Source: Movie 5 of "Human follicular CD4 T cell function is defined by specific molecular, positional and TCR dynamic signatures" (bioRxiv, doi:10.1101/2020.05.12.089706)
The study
The authors compare CD4 T cell subsets from human tonsil, including follicular helper (TFH) cells, in their tissue position, phenotype, gene expression and T cell receptor (TCR) behaviour. Here, sorted live cells are placed on a glass-supported lipid bilayer carrying dye-labelled anti-CD3 antibody (OKT3), CD80 and ICAM-1, standing in for an antigen-presenting cell.

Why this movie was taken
It is one of three live recordings (movies 4-6) of contact formation by sorted PD-1lo, PD-1dim and PD-1hi (TFH) cells, imaged by TIRF microscopy with a 100x objective at 37°C. If the legend follows movie order, this is a PD-1dim (pre-TFH) cell, but the subset is not labelled and is unsure. Red: ICAM. Green: TCR, seen through the labelled anti-CD3. Panels appear to be red, green and merge, left to right. The printed clock runs from 0 to about 3 min 57 s over 51 frames (about 4.7 s apart if evenly spaced; the methods say 1 s). Scale bar length is not stated.

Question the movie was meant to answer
How are TCR and ICAM distributed at the contact, and does this change over time?

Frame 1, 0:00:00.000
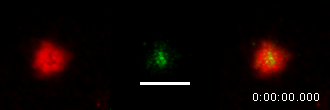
A human tonsil CD4 T cell, possibly PD-1dim, is building an immunological synapse on a bilayer that stands in for the antigen-presenting cell. Its TCR-CD3 complexes bind the mobile labelled anti-CD3, its LFA-1 binds ICAM-1, and its CD28 can bind the unseen CD80. Because these ligands diffuse freely, they gather where the cell's receptors hold them, so each signal reports ligand capture at the contact more than total receptor. In other T cells on bilayers, TCR microclusters form as the cell spreads, and actin flow, later with dynein, carries them inward (PMC4923147). A mature synapse then has a TCR-rich centre inside an LFA-1–ICAM-1 ring. The recording tests whether this cell sorts its receptors that way, and whether the pattern lasts.

The cell has already adhered and engaged its TCRs, so clock zero is probably not first touch. ICAM-1 has accumulated across nearly the whole contact, almost evenly from middle to rim, with small, irregular dips near the middle and no cleared centre. TCR–anti-CD3 is in many separate puncta, densest near the middle and sparser outward. The brightest central puncta tend to lie in the ICAM-1 dips, whereas the outer ones show no such match. This looks like an early synapse in which TCR and LFA-1 already separate locally at the middle, but not across the contact as a whole.

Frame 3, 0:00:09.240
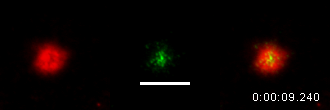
The cell is pulling in the edge of its contact and shifting its central TCR microclusters, while TCR and LFA-1–ICAM-1 stay only locally sorted. The ICAM-rich area has lost its angular corners and become roughly a tenth to a seventh smaller, so the cell's edge has probably pulled in at those points while LFA-1 holds the rest.

At the middle, the brightest TCR–anti-CD3 puncta have tightened into a small elongated cluster, with others still scattered around it. One isolated punctum just beyond the ICAM-rich area moves steadily toward the centre, by about a tenth of the contact's width in 9 s. Centripetal actin flow would explain this, although a single track could also reflect the membrane edge retracting, and actin is not labelled. Faint puncta at the rim show TCR still engaged there.

The central ICAM-1 gaps have become shallower and have shifted rather than merging, yet bright central TCR puncta still tend to lie in the ICAM-poorer spots. LFA-1 exclusion at the middle is therefore real but shallow and mobile, following the TCR clusters as they rearrange.

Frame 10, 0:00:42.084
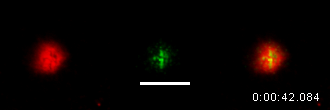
The cell is rearranging its central TCRs into a larger assembly, and the sites of LFA-1–ICAM-1 exclusion move with them. The central TCR–anti-CD3 puncta have lined up and partly fused into an elongated streak with a short side arm. This builds up gradually and is clearest at the end, while dimmer puncta remain scattered outside. The outermost TCR has drawn in slightly, but the share of TCR near the middle has hardly changed. The streak therefore probably forms mainly by local alignment and merging of puncta already there, with little net supply from actin-driven inward transport.

ICAM-1 gaps deepen again at new positions: one opens and widens beside the streak, and another becomes distinct nearer the edge, at the streak's lower end. The gap beside the streak holds only moderate TCR. TCR–anti-CD3 probably holds the membranes closer together than the longer LFA-1–ICAM-1 pair allows, favouring local separation, but the match at the middle is looser than at the start because much of the streak now overlaps ICAM-1.

Segregation is still patchy: ICAM-1 fills much of the centre, no ring has formed, and the contact's overall size has changed little.

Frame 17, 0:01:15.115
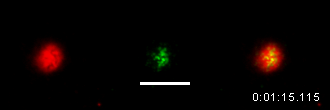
The cell is contracting its contact and concentrating LFA-1–ICAM-1 at the middle, while its TCRs rearrange without building a central cluster. The ICAM-1 area loses its pointed corner and much of its diffuse fringe, becoming visibly smaller and rounder. The TCR footprint shrinks by about a tenth over the same interval, so this is real contraction, although general fading of labelled ICAM-1 exaggerates the loss at the rim. Actomyosin tension may drive it: mouse CD4 T cells on bilayers need myosin IIA for this contraction (PMC3421155).

The TCR–anti-CD3 streak did not last, so it was a temporary alignment rather than the start of a stable centre. It broke into a branched group of puncta, one briefly brighter than the rest, and then into short, thick segments. Fewer puncta remain outside this group, as expected if they draw in with the shrinking contact and merge locally.

ICAM-1 at the middle grows brighter while the rim dims, and the central TCR puncta no longer lie in clear ICAM-1 dips, so the early separation at the middle is fading. Exclusion elsewhere is local and changeable: the widest gap narrows after about 56 s while narrow slits shift or appear elsewhere. These lie mainly on one side, near the TCR-rich region, with no ring.

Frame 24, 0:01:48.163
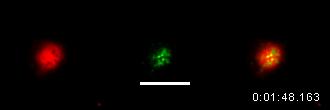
The cell is now clearing LFA-1–ICAM-1 from several separate spots, making a multifocal contact rather than one TCR centre inside a ring. From about 1:34 the slits widen into distinct gaps, one toward the lower edge and one on the upper side. They change shape but persist, and a smaller gap appears on the previously unbroken side by the end. ICAM-1 remains strongest at the middle, the reverse of a mature synapse.

TCR–anti-CD3 gathers into patches that largely match the two main gaps, supporting local exclusion by close TCR contacts. Yet the brightest central TCR puncta still overlap ICAM-1, so TCR clustering alone does not ensure clearance there, although near-saturated ICAM-1 signal could hide small gaps.

Contraction has mostly stopped. A faint ICAM-1 extension with a few weak TCR puncta appears at the lower edge from about 1:34, probably a thin protrusion testing new bilayer. Inward transport may be balanced by this renewed edge activity, or be too weak to merge the patches.

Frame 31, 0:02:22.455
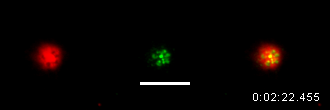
The cell is settling into a multifocal synapse, with one TCR focus at the middle and separate TCR patches around it. From about 2:02, the long, hooked ICAM-1 gap on the upper side breaks into compact, rounded holes. By 2:12 these form an arc with the lower gaps around an ICAM-rich core, and they hold nearly the same places to 2:22. Branched TCR–anti-CD3 segments round up over the same period into discrete patches that largely fill the holes, as expected if close TCR contacts coalesce and locally exclude LFA-1–ICAM-1. The brightest central puncta condense into one, probably by merging, yet this focus still overlaps strong ICAM-1.

The lower protrusion has withdrawn by about 2:12, taking its weak TCR puncta with it, and the contact is rounder. The patches still do not fuse, which weakens my idea that edge activity balances inward transport. Weak centripetal flow, or local anchoring of the patches, now seems more likely.

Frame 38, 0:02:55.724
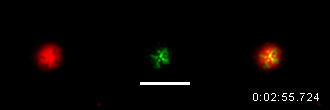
The cell keeps its multifocal synapse but reworks the TCR pattern inside it, so "settling" in my last note was too strong. The single round central TCR–anti-CD3 focus stretches from about 2:32. By 2:42 two bright puncta flank its lower end, and by 2:55 these and the neighbouring patches form short arms, like spokes around the middle. Puncta are probably lining up and partly joining along radial paths, perhaps actin-guided, although actin is unlabelled.

There is no net inward collection: the lower patch shifts slightly outward after about 2:42, while the patch on the lower right enlarges in place, probably by local merging. This fits weak or uneven centripetal flow better than firm anchoring.

LFA-1–ICAM-1 stays excluded at several outer TCR patches, and their gaps change shape without joining. The core still holds both ICAM-1 and the brightest TCR signal. The contact loses a little more diffuse fringe but otherwise stays compact and round, with adhesion maintained.

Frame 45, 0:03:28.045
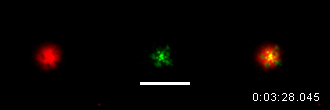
The cell keeps its multifocal synapse, but one exclusion zone now breaks through the LFA-1–ICAM-1 border. From about 3:09 the lower-right ICAM-1 gap widens into a wedge, and by 3:18 it opens at the contact edge. The TCR–anti-CD3 patch there lengthens into an arm reaching outward by roughly a tenth of the contact's width, leaving TCR at the margin with little ICAM-1 around it. A second TCR arm extends a similar distance toward the upper-right margin as the ICAM-1 there thins.

This is opposite to the direction expected from centripetal transport alone. In other primary T cells on bilayers, about 40% of moving TCR clusters travel outward, carried by outward actin waves (PMC12936205), so the cell may be pushing these patches toward its edge. Actin is unlabelled here, and growth of the patch along its outer edge by fresh anti-CD3 binding, or local membrane movement, would look similar. LFA-1 adhesion beside the arms probably weakens: the ICAM-1 border draws in on these sides but hardly at the opposite side, so general fading alone does not explain it.

The lower gap persists and the left one becomes shallower. The ICAM-rich core still holds the brightest TCR puncta, so the cell forms neither a cleared centre nor a closed adhesion ring.

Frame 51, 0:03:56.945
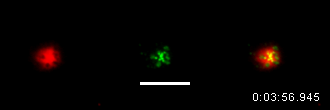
The cell pulls its lower-right TCR arm back from the margin, so that outward break was temporary. From about 3:42 this TCR–anti-CD3 arm shortens and dims, and by 3:56 it is a compact patch nearer the centre. Its LFA-1–ICAM-1 gap narrows to a notch. The lower and upper-right patches also become rounder, probably by local coalescence, but they stay near the margin, so there is no general inward sweep.

On the opposite side, a faint ICAM-1 fringe spreads from about 3:37, and weak TCR puncta appear at and beyond it from about 3:42, clearest by 3:52–3:56. The cell is probably extending thin protrusions and engaging fresh anti-CD3 there. The left ICAM-1 gap deepens again.

The brightest TCR puncta still form a branched cluster within the ICAM-rich core, the reverse of the first frame, where central puncta lay in ICAM-1 dips. Over nearly four minutes, this cell therefore shifts its TCR–LFA-1 separation from the middle to the outer patches of a changing, multifocal synapse, and no stable TCR centre inside an adhesion ring forms.

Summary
The T cell captures mobile anti-CD3 through its TCR–CD3 complexes and ICAM-1 through LFA-1, so the two signals map its TCR and adhesion contacts. At 0:00 it has already adhered, with ICAM-1 spread almost evenly and many TCR puncta, densest centrally, where they lie in small ICAM-1 dips. By 0:42 the central puncta line up as a streak, which breaks into branched segments by 1:15 as the contact contracts and ICAM-1 concentrates at the middle. From about 1:34 gaps widen at outer TCR patches, probably because close TCR contacts exclude the longer LFA-1–ICAM-1 pair. These become compact holes around an ICAM-rich core by 2:12–2:22. The TCR pattern turns spoke-like by 2:55, and one arm breaks through the adhesion border at about 3:18, then pulls back by 3:56 as new TCR puncta appear on the opposite side. Total TCR–anti-CD3 signal and its central share change little, so the cell mostly rearranges TCR already engaged. Actin flow probably moves and merges the puncta, but too weakly or unevenly to gather them into one centre.

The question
TCR is concentrated centrally in bright puncta that overlap an ICAM-rich core, with separate outer patches where ICAM-1 is reduced. This does change: central puncta in shallow ICAM-1 dips (0:00) become a streak (0:42), then outer patches with matching gaps (1:48), then spokes (2:55) and rounded outer patches (3:56). Separation of TCR from ICAM-1 thus moves from the middle to outer patches. The contact contracts mainly in the first 75 s; later ICAM-1 loss at the rim is partly fading of the label, since bilayer background and a fixed speck also fade. No TCR centre inside a closed ICAM-1 ring forms within four minutes. A cell in a companion recording (movie 4) does hold one, so these bilayers can support that pattern.

The movie answers the question clearly for this cell, except that near-saturated ICAM-1 signal from about 1:20 could hide small central gaps. For the subset it answers only partly: this is one cell of uncertain identity, with no later time points.

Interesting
1. Central TCR puncta sit in ICAM-1 dips at the start but overlap the ICAM-rich core later, while outer TCR patches come to exclude ICAM-1. Membrane spacing or LFA-1 density may change differently in these zones. I am moderately sure of the pattern, less of the cause. Unsaturated ICAM-1 imaging with interference-based measurement of membrane height would test it.

2. TCR patches merge locally and sometimes extend outward (about 3:09–3:28) instead of collecting centrally. Outward actin waves carry TCR clusters in other primary T cells (PMC12936205); weak centripetal flow with fresh anti-CD3 binding is an alternative. I am confident about the outward extension, unsure of its mechanism. Labelled actin, photobleaching of single patches, and actin or dynein inhibition would separate these ideas.

3. Protrusions carrying weak TCR puncta appear at about 1:34, mostly withdraw by 2:12, and a new fringe spreads on one side from about 3:37. The cell may be probing for more ligand, or starting to break symmetry and move. I have low confidence in either. Longer recordings with a membrane label and calcium reporter, across many cells and ligand densities, would help.

